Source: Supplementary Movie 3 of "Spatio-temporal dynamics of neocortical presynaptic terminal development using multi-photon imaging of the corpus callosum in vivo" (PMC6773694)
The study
The authors image presynaptic terminals of corpus callosum axons in living, anaesthetised postnatal mice. AAV1 encoding Cre-GFP is injected into one hemisphere of stop-flox synaptophysin-tdTomato mice at P4. A cranial window is placed over primary somatosensory cortex at P10, and the upper layers of the hemisphere opposite the injection are filmed by two-photon microscopy.

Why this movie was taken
It is a short time-lapse example of how labelled puncta behave over minutes, here in a P18 mouse. White is synaptophysin-tdTomato, marking presynaptic terminals (boutons); axons and postsynaptic cells are not shown. Single panel, probably a projection of a z-stack (1 µm steps). One frame every 30 s, about 10 min in total, clock in min:sec, shown at 150x real time. The file opens with a title card and the sequence is repeated three times, so jumps back to the start are not biological. Blue arrows mark the puncta of interest. Scale bar 3 µm.

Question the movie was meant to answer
Do the number, position, size and shape of the marked puncta change over minutes, and if so how?

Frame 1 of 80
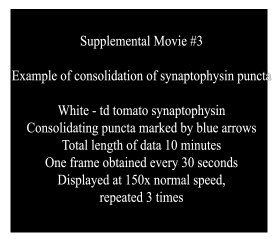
Callosal projection neurons in one hemisphere send axons across the corpus callosum to the upper layers of the opposite somatosensory cortex, where they form boutons on local neurons. Each bouton holds a pool of synaptic vesicles, and synaptophysin is an abundant protein of the vesicle membrane. Cre delivered at P4 switches on synaptophysin-tdTomato only in infected neurons and, because the injection is in the other hemisphere, puncta here should belong to callosal axons. A punctum therefore reports a cluster of vesicles or their precursors, and does not prove a working synapse.

In other developing neurons, vesicle clusters and transport packets move along axons on motors, pause, split, merge and are shared between neighbouring boutons within minutes. At P18 callosal axons are probably still refining their terminals, so stable and mobile clusters may coexist. Sampling every 30 s can follow slow rearrangement, but would miss much of fast transport.

No tissue is visible yet: this frame is the title card, so the starting state of the terminals is unknown. The card calls the event "consolidation", the authors' reading. To support it, separate puncta should come together and stay together, with their signal pooled, rather than one fading or two merely overlapping in projection.

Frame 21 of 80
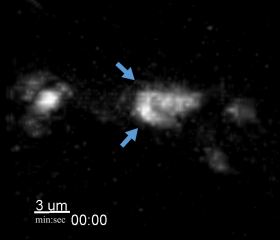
The callosal terminals begin with their vesicle protein unevenly distributed. At 00:00 the arrowed synaptophysin-tdTomato forms two lobes that already meet at one end, where the signal is strongest, with a dimmer cleft between them that opens at the other end. Together they span about 6 by 3.5 µm. Cortical boutons are typically about 1 µm or less across, so this is probably several vesicle clusters, in one enlarged varicosity or in neighbouring boutons, blurred together by optics and projection. Because the axon is unlabelled, one branch cannot be told from two that cross.

A compact, bright cluster with a faint surround lies about 8 µm away, and two dimmer ones sit on the opposite side, so vesicle content probably differs between sites. These neighbours are useful controls: drift or focus change should affect them too. This is only the baseline; consolidation would now mean the cleft closing while total signal is kept.

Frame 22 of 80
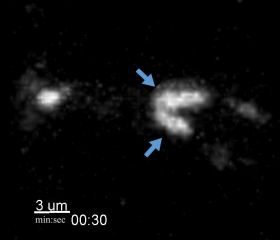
The vesicle clusters have rearranged within 30 s, and so far in the direction opposite to consolidation: the cleft has deepened and the two lobes now form a clear C, still joined at the closed end. Synaptophysin-tdTomato no longer peaks at that junction and is brighter along both arms, as if vesicle material had been redistributed from the join into the lobes. The closed end has also retreated about 1.5 µm toward the open side, while the compact neighbour has stayed in place, so drift of the whole field cannot explain it.

Averaged over 30 s, this is only about 0.05 µm/s, far below fast axonal transport (around 1 µm/s), though brief runs and pauses could hide in the gap. Vesicles probably shift along the axon on motors, or the varicosity itself changes shape. However, the dim neighbours also changed shape slightly, so tissue motion or a focus shift during the z-stack could have sharpened the cleft; one interval cannot settle it.

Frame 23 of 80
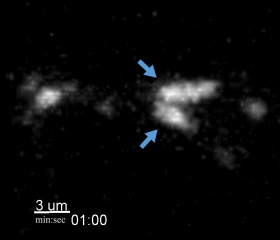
The two vesicle clusters are starting to part but remain joined. The synaptophysin-tdTomato bridge that closed the C is now a dimmer seam at about 60% of core brightness, against about 70% at 00:30, leaving a long upper cluster and a shorter lower one, each with its own bright core. Signal has thus fallen at the junction since 00:00, although this second step is small and the compact neighbour also dims by about a tenth. Two distinct bright cores favour two vesicle pools that were touching, or overlapping in projection, over one uniform pool. Both clusters shift about 0.5 µm the same way, keeping their cores about 2 µm apart, so parting here means a weaker bridge, not clusters travelling apart. The closed end has stopped retreating.

The upper cluster's far tip has extended by about 0.8 µm, perhaps as vesicles spread along the axon. However, the dim neighbours on that side shifted the same way by a similar or smaller amount, and one became rounder, while the compact neighbour stayed put. Local tissue movement or a focus change could therefore explain part of this. Consolidation has not begun.

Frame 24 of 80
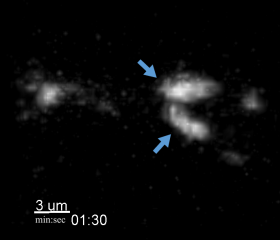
The two vesicle clusters now move apart as their bridge weakens sharply. The lower one shifts about 1.2 µm away from the former closed end, while its brightest core moves almost 2 µm to the leading end, leaving a thin, bent tail that still meets the upper cluster at roughly 40% of core brightness. The core outran the outline while the cluster's total synaptophysin-tdTomato hardly changed, so vesicles probably redistributed within this cluster while it moved, perhaps carried along a curved stretch of axon. This averages roughly 0.06 µm/s, again slow net movement.

The upper cluster stays largely in place, but its signal gathers toward the middle and near end and its far tip dims, so the earlier spread into that tip was not sustained. The two clusters therefore behave differently, strengthening the case for separate pools. The compact neighbour holds still and the two dim ones shift by less, in different directions. Uniform drift cannot explain this, although local distortion or focus change may contribute. Consolidation is still not visible.

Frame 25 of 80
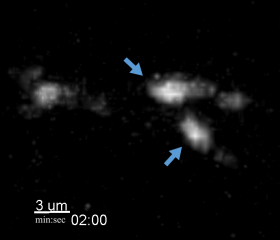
The two vesicle clusters have now separated: the lower cluster's tail is gone, and a dark gap a little under 1 µm wide lies where the bridge was. The lower cluster has shortened from a bent strip of about 4.5 µm to a straighter body of about 3.5 µm, with its brightest core now near the middle. That core hardly brightens, and the cluster's total synaptophysin-tdTomato falls by about a quarter while the compact neighbour's total barely changes. The tail's vesicles were therefore not simply gathered into the body; some probably dispersed or left the focal range.

In the upper cluster, signal concentrates further at the near end while the far half dims, continuing the earlier trend without shortening the cluster. However, its centre shifts by about 0.9 µm, and both dim neighbours shift the same way, one by about 1.5 µm so that it nearly touches the dim far tip. Local tissue distortion may therefore explain part of the upper cluster's movement. It does not readily explain the lower cluster's lost tail. The pools are now distinct and have not merged.

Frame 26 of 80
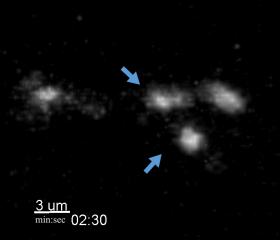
The upper vesicle cluster loses synaptophysin-tdTomato as its once-dim neighbour gains it. The upper cluster gives up its far half, shortening from about 6 to 4 µm, and drops about 40% of its signal. The neighbour more than doubles in area and roughly triples in signal, extending into the vacated stretch. Their sum stays constant within a few per cent, and the compact neighbour barely changes. This balance fits vesicles passing between adjacent boutons on one axon; merging and shedding of vesicle packets is known in hippocampal axons, but pool turnover there averages only about 4% per minute (PMC2908741). So much in 30 s would suggest a large cluster moving as a unit rather than a trickle. The unlabelled axon leaves this a guess, and a local tilt in focus could still dim one cluster and brighten the other.

The lower cluster becomes rounder, from an oblong of about 3.5 µm to a body of about 2.5 µm, but its total signal falls by about a fifth without a brighter core, so gathering of its vesicles is not shown. Its shift of about 0.7 µm is less informative, because the upper cluster and the faint cluster beyond it move similarly, suggesting local tissue displacement. The two arrowed pools remain separate.

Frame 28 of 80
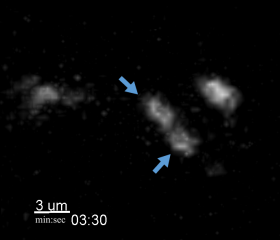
The two arrowed vesicle clusters have reversed course and come into contact, the first movement in the direction of consolidation. In the first 30 s the upper cluster swings from pointing at its brightened neighbour to pointing at the lower cluster, and the distance between their centres falls from about 3.9 to 3.2 µm. In the next 30 s that spacing barely changes, but a dim synaptophysin-tdTomato seam joins them into one oblique chain about 7 µm long. Vesicles probably redistributed along a bent axon, or the axon itself bent; overlap in projection remains possible.

The pools are not yet merged, because two bodies remain and both dim rather than brighten. The compact neighbour on the far side also dims while staying in place, so a focus change probably contributes. The once-dim neighbour stays bright and draws in a lobe that had briefly reached toward the upper cluster. Its gain was therefore not a single-frame flicker, although sharing of vesicles remains unproven.

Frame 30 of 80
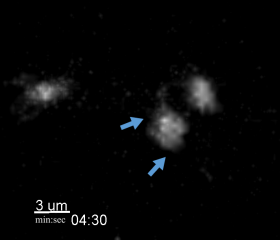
The two vesicle pools now appear to consolidate: the separate synaptophysin-tdTomato bodies become one rounded cluster about 3.4 µm across. Over the first 30 s their centres draw about 0.6 µm closer, to less than 2.5 µm, as the upper pool brightens while the lower dims. Over the next 30 s the boundary between them disappears, leaving an uneven cluster brightest on the upper pool's side. Its area is nearly that of both pools combined, and its total signal falls by only about a tenth over the minute, no faster than the compact neighbour's side. Pooling therefore fits better than loss of one partner. Vesicles probably moved along a short axon stretch into a shared varicosity and have not yet mixed evenly.

However, the once-dim neighbour also shifts about 1.5 µm, rotates and dims, while the compact neighbour holds still. Local tissue or axon movement may therefore have stacked the pools in projection. Only persistence as one body would favour true merger.

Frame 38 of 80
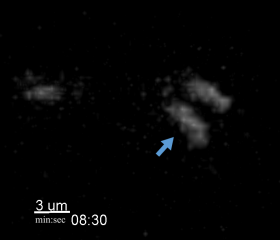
The consolidated vesicle pool has persisted: synaptophysin-tdTomato remains one continuous body for four more minutes, with no dark gap reopening. The arrowed pair now counts as a single punctum, which makes true merger more likely than a brief overlap. At 05:00 the signal is still concentrated on the former upper pool's side, with a dim tail on the other. By 06:00 that imbalance has eased, consistent with vesicles mixing within a shared varicosity.

Until 07:30 the merged cluster stays near 4 µm long while its width varies; it then stretches to about 5 by 2 µm at 08:00 and is still elongated at 08:30. The once-dim neighbour has lengthened too, and both shift about 1.5 to 2 µm the same way in the last 30 s. Vesicles may be spreading along two axon stretches, but shared local deformation or motion during the scan explains the coordination better. The pool fades by about 40% over these four minutes, yet the distant compact neighbour stays put and fades by about half, so bleaching or focus change can account for the dimming; vesicle loss cannot be inferred.

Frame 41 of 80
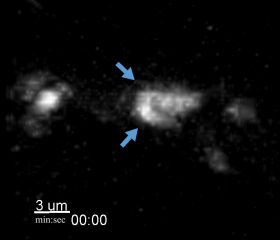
The merged vesicle pool remains a single punctum to the end of the recording, but its elongation was temporary. By 09:00 synaptophysin-tdTomato has drawn into a compact body about 3.2 by 2 µm and its core has brightened. By 09:30 it has lengthened slightly and lost about 40% of its signal, still without splitting. Vesicles are probably shifting within one varicosity, although a local change of tilt or focus could produce the same shape cycle. The neighbour stays separate, and a faint cluster of about 1 µm near both becomes clearer; it could be a small vesicle packet, but its origin is not visible.

The return to 00:00 is the movie restarting, not a re-splitting. Against that baseline, two joined lobes have become one body, centred about 4.5 µm away, while the compact neighbour's core moved only about 0.4 µm. That supports local rearrangement rather than drift. The whole field fades to roughly a quarter, compact neighbour included, so fading says little about vesicle number. The balance between clusters is more telling: the once-dim neighbour rises from about a tenth of the local signal to about two fifths at 02:30 and keeps roughly that share. The final punctum therefore probably does not hold all the vesicles of the starting pair.

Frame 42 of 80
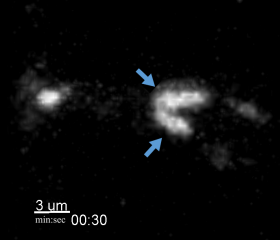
This is the first 30 s replayed, so the vesicle pools have done nothing new, and the repeat is not independent evidence that they re-split. With the outcome known, the opening of the C reads as the first step of separation: synaptophysin-tdTomato no longer peaks at the junction and brightens along both arms, which become the two pools that part by 02:00 and reunite by 04:30.

The closed end retreats about 1.5 µm while the arm tips advance by only about 0.7 to 1.2 µm, so the structure shortens as well as shifts. Vesicle redistribution or reshaping of the varicosity could do this, with local tissue displacement contributing, since the nearest dim neighbour shifts similarly.

Because the lobes were already joined at 00:00, the sequence is better described as separation followed by reunion, which may be reversible exchange rather than a one-way loss of a bouton.

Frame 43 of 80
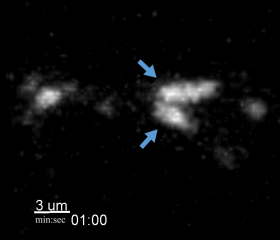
This is the same interval replayed, so the terminals have done nothing new, and the thinning seam is not a second separation. It does show that the two vesicle pools are not independent bodies yet: synaptophysin-tdTomato between them falls but stays above background. A thin vesicle bridge could remain, or optical blur could be filling a real gap.

The replay also refines the upper pool's change. Its near end hardly moves while its far tip advances about 0.9 µm, so the pool lengthens rather than simply shifting. Vesicles probably spread along the axon. Both dim neighbours beyond that tip shift about 0.6 µm the same way, so local stretch of the tissue could account for much of the advance. The upper pool's diffuse margin also disappears, pointing to some focus change.

A faint cluster toward the compact neighbour is slightly clearer, possibly a small vesicle packet, but too weak to count as new.

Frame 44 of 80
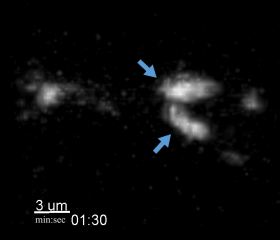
This is the same interval replayed, so the terminals have done nothing new. The replay does show how the lower vesicle pool moves: its brightest synaptophysin-tdTomato goes to the place where a dim tip already lay at 01:00, while the broad end near the upper pool narrows to a bent strip about 1 µm wide. Vesicles therefore probably flowed along an existing stretch of axon or varicosity, filling one end as the other emptied, rather than the whole bouton travelling. Bending of the axon itself could contribute.

The upper pool keeps nearly the same length but widens by about 0.6 µm as its diffuse margin returns. A margin that fades and reappears within a minute points to focus change, so the dimming of its far tip is weak evidence for vesicle withdrawal. The two dim neighbours shift only about 0.5 to 0.7 µm, in different directions, and the compact one holds still, so simple drift cannot explain the lower pool's larger core shift.

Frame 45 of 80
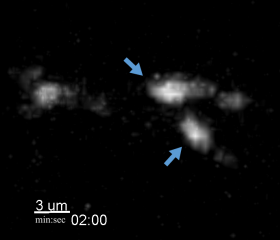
This is the same interval replayed, so the terminals have done nothing new, but the replay changes how the lower vesicle pool's detachment reads. The pool straightens from a bent strip into a broader spindle about 3.5 µm long. As its tail vacates the old junction, its far end advances about 1 µm, while its brightest synaptophysin-tdTomato shifts only about 0.6 µm. Some vesicles probably redistributed forward along a short axon stretch, although axon bending could also straighten the pool. Because the pool's total signal falls by about a quarter, not all of the tail is accounted for by this forward shift.

A faint tip still points toward the upper pool, so a thin vesicle bridge below detection could remain.

The upper pool and both dim neighbours shift about 0.9 to 1.6 µm in one direction while the lower pool moves differently, so a shared displacement alone cannot explain the parting. Uneven tissue deformation could. The compact neighbour stays put and its core dims although its side of the field keeps its total, so a slight focus change may also contribute.

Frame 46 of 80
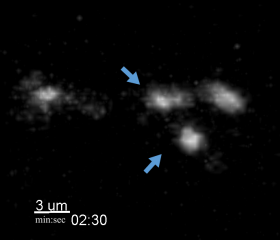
This is the same interval replayed, so the terminals have done nothing new, but the replay sharpens the case for exchange between the upper vesicle pool and its neighbour. The two nearly fixed outer ends bracket the change: the upper pool's far edge withdraws about 1.8 µm while the neighbour's facing edge advances by about the same amount. A stretch of nearly 2 µm has effectively changed hands, and the neighbour gains about as much synaptophysin-tdTomato as the upper pool loses. The upper pool's far part may have split off and joined the neighbour, as vesicle packets merge with and leave clusters in other neurons (PMC2908741). That part held only about a third of the neighbour's gain, so vesicles from the upper core, or a focus change, must also contribute.

The arrowed pools stay about 4 µm apart, core to core, and shift together with the faint cluster beyond by roughly 0.7 to 1 µm. Local displacement therefore explains most of their movement. The lower pool's shortening is not explained by it; because the pool also loses about a fifth of its signal, axon tilt or partial loss from focus fits at least as well as vesicle gathering.

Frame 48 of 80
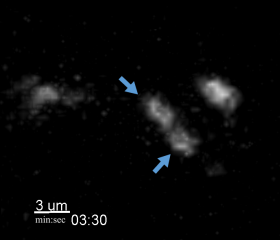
This is the same minute replayed, so the terminals have done nothing new, but the replay separates two steps in how the vesicle pools meet. First, the upper pool pivots: its outer end stays nearly fixed while the rest swings about 35° toward the lower pool, cutting the spacing between their centres by about 0.7 µm; it reaches about 50° in the second step. A bending axon would produce such a pivot, although vesicles could instead have moved from one branch to another. Then, with little further approach, the upper pool extends slightly and the seam fills, while the lower pool's synaptophysin-tdTomato dims by more than a quarter. The lower pool does not spread, so contact comes from the upper pool's side, or from blur.

As it pivots, the upper pool leaves its neighbour. At 03:00 the neighbour sends a dim lobe into the vacated stretch, then draws it back by 03:30. It keeps the signal it had gained, so the earlier change is not simply reversed.

The faint cluster beyond shifts about 0.6 µm alongside the lower pool, then returns while the lower pool does not. Local tissue displacement can explain the first shift, but not readily the second. Dimming of the fixed compact neighbour still points to some focus change or bleaching.

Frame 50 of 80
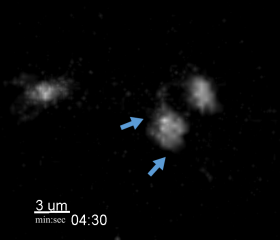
This is the same minute replayed, so the merger is not a second event, but the replay shows each vesicle pool drawing in from its own outer end. By 04:00 the upper pool's far tip withdraws about 1.3 µm while its synaptophysin-tdTomato concentrates into a brighter core. By 04:30 that core has moved only about 0.4 µm, while the lower pool's far edge retreats about 0.8 µm and the boundary fades. The pair shortens from about 6.6 to 5.2 to 3.5 µm, roughly 0.05 µm/s, so vesicles probably gathered slowly into a shared varicosity.

The once-dim neighbour shifts mainly in the first step, then swings about 40° as the boundary vanishes. Local tilting could therefore have foreshortened the pair, even though the compact neighbour holds still.

A faint arc now rises from the merged pool toward that neighbour. It is dim but clearly above the background speckle; it may be sparse vesicles on a connecting axon, although a single appearance cannot establish that.

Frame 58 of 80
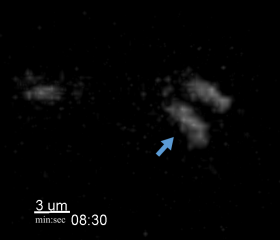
This is the same four minutes replayed, so the vesicle pool has not merged or elongated a second time. It remains one continuous body, but its shape changes in steps. By 06:00 synaptophysin-tdTomato has narrowed from a round cluster about 3.4 µm across to roughly 4 by 2.4 µm. The pool widens again to about 2.7 µm by 07:30, then stretches to about 5 by 2 µm at 08:00. The merged vesicles therefore probably shift within a short axon stretch rather than settling at once into a fixed, compact bouton, although tilt could also change the apparent shape.

The neighbour rotates first, between 05:00 and 06:00, while the pool stays steep; the pool turns by 06:30, and both then lie roughly parallel. Separate turns suggest local axon bending or vesicle redistribution, whereas the final shared shift of about 1.5 to 2 µm, with the distant compact neighbour fixed, fits local displacement.

Faint signal between pool and neighbour recurs at 06:00, as a strand nearly 2 µm long, and a small faint cluster lies beside them at 07:30 and 08:30. Both stand above background, so noise is unlikely. They may be sparse vesicles, but a connecting axon remains unproven.

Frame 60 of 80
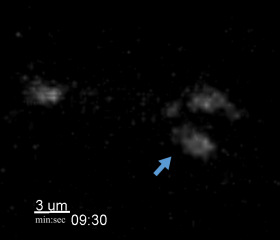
This is the same last minute replayed, so the terminals have done nothing new, but it shows the merged vesicle pool's length pulsing. Synaptophysin-tdTomato gathers from a strip of almost 5 µm into a bright body of about 3 µm by 09:00, with no change in total signal. By 09:30 it extends again to almost 4 µm, about 40% dimmer, with a faint tail. Vesicles probably shift back and forth within one varicosity or short axon stretch, although local tilt could foreshorten it.

In the last 30 s the pool's centre moves about 1 µm outward and its brightest part about 2 µm, while the neighbour's brightest part moves about 1.2 µm the opposite way, from its outer to its inner lobe. Simple drift cannot explain that. The distant compact neighbour stays put and does not dim with the pool, which also weakens a whole-field focus change; a local one remains possible.

The small faint cluster is already present at 08:30 and shifts about 1.6 µm in roughly the pool's direction, so it probably rides on local displacement rather than budding from the pool.

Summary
Callosal axons store neurotransmitter vesicles in boutons. Synaptophysin-tdTomato reports clusters of these vesicles or their precursors, not proven synapses. The arrowed clusters began as two lobes joined at one end (00:00). Signal then stopped peaking at the junction (00:30–01:00), the lower cluster moved off as the bridge weakened (01:30), and a dark gap separated the two by 02:00. At 02:30 the upper cluster lost its far half and about 40% of its signal while an adjacent neighbour gained a similar amount. The arrowed clusters then approached (03:00), touched through a dim seam (03:30), drew closer (04:00) and became one body by 04:30. That body stayed single to 09:30 while its length and brightness varied.

Vesicles probably redistributed along short axon stretches at net speeds of about 0.05 µm/s, far below fast transport. Axon bending, local tissue displacement and focus change could also contribute. The compact distant neighbour stayed within about 0.7 µm of its starting place, yet faded to roughly a quarter, as did the rest of the field. The authors' movie of a dividing punctum also loses about half its signal in ten minutes, so fading is not specific to these puncta. Later returns to 00:00 are replays.

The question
Partly answered. All four properties of the marked puncta change within minutes. Number: two joined lobes (frame 21) part (frame 25), make contact (frame 28) and become one (frame 30), with one remaining at the end (frames 38, 40 and 60). Position: the final body lies about 4.5 µm from the starting pair's centre, while the compact neighbour's core moved only about 0.4 µm. Size and shape: the clusters shorten and round up; the merged body, about 3.4 µm across, stretches to about 5 µm (08:00) and recompacts (09:00).

Persistence for five minutes supports consolidation, and at merging the pair lost no more signal than the compact neighbour. However, the axon is unlabelled, frames are 30 s apart and the projection hides depth, so merger of vesicle pools is not proven.

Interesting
First, the lobes were joined before they separated and reunited. This could mean reversible exchange rather than one-way bouton loss. Confidence is high for the sequence, low for the mechanism. In developing inhibitory cortical axons in culture, synaptophysin packets move, split and reappear at the same sites together with changes in the bouton itself (PMC3512030), so a reshaping varicosity is as plausible as vesicles moving inside a fixed one. A cytosolic axon label, faster isotropic stacks and longer recording would test it.

Second, at 02:30 the upper cluster's loss matched its neighbour's gain, with their sum unchanged. The neighbour kept about two fifths of the local signal afterwards, up from about a tenth, so the merged punctum is probably not the whole starting pair. Vesicles shared between hippocampal boutons turn over at only about 4% per minute (PMC2908741), so a large cluster moving as a unit fits better than gradual sharing. Confidence is moderate for the shift in signal and low for the mechanism, because local focus change could mimic it and cluster identity is uncertain across 30 s. Photoactivatable synaptophysin in one cluster, with an axon label, would show whether material transfers.

Third, after merging, the body lengthened, compacted (09:00) and lengthened again. Its vesicle pool may remain loosely anchored at P18. Confidence is low, because tilt could foreshorten it. Imaging with an active-zone marker such as Bassoon, a static reference label and actin or microtubule perturbation, and comparison with adults, would test this.

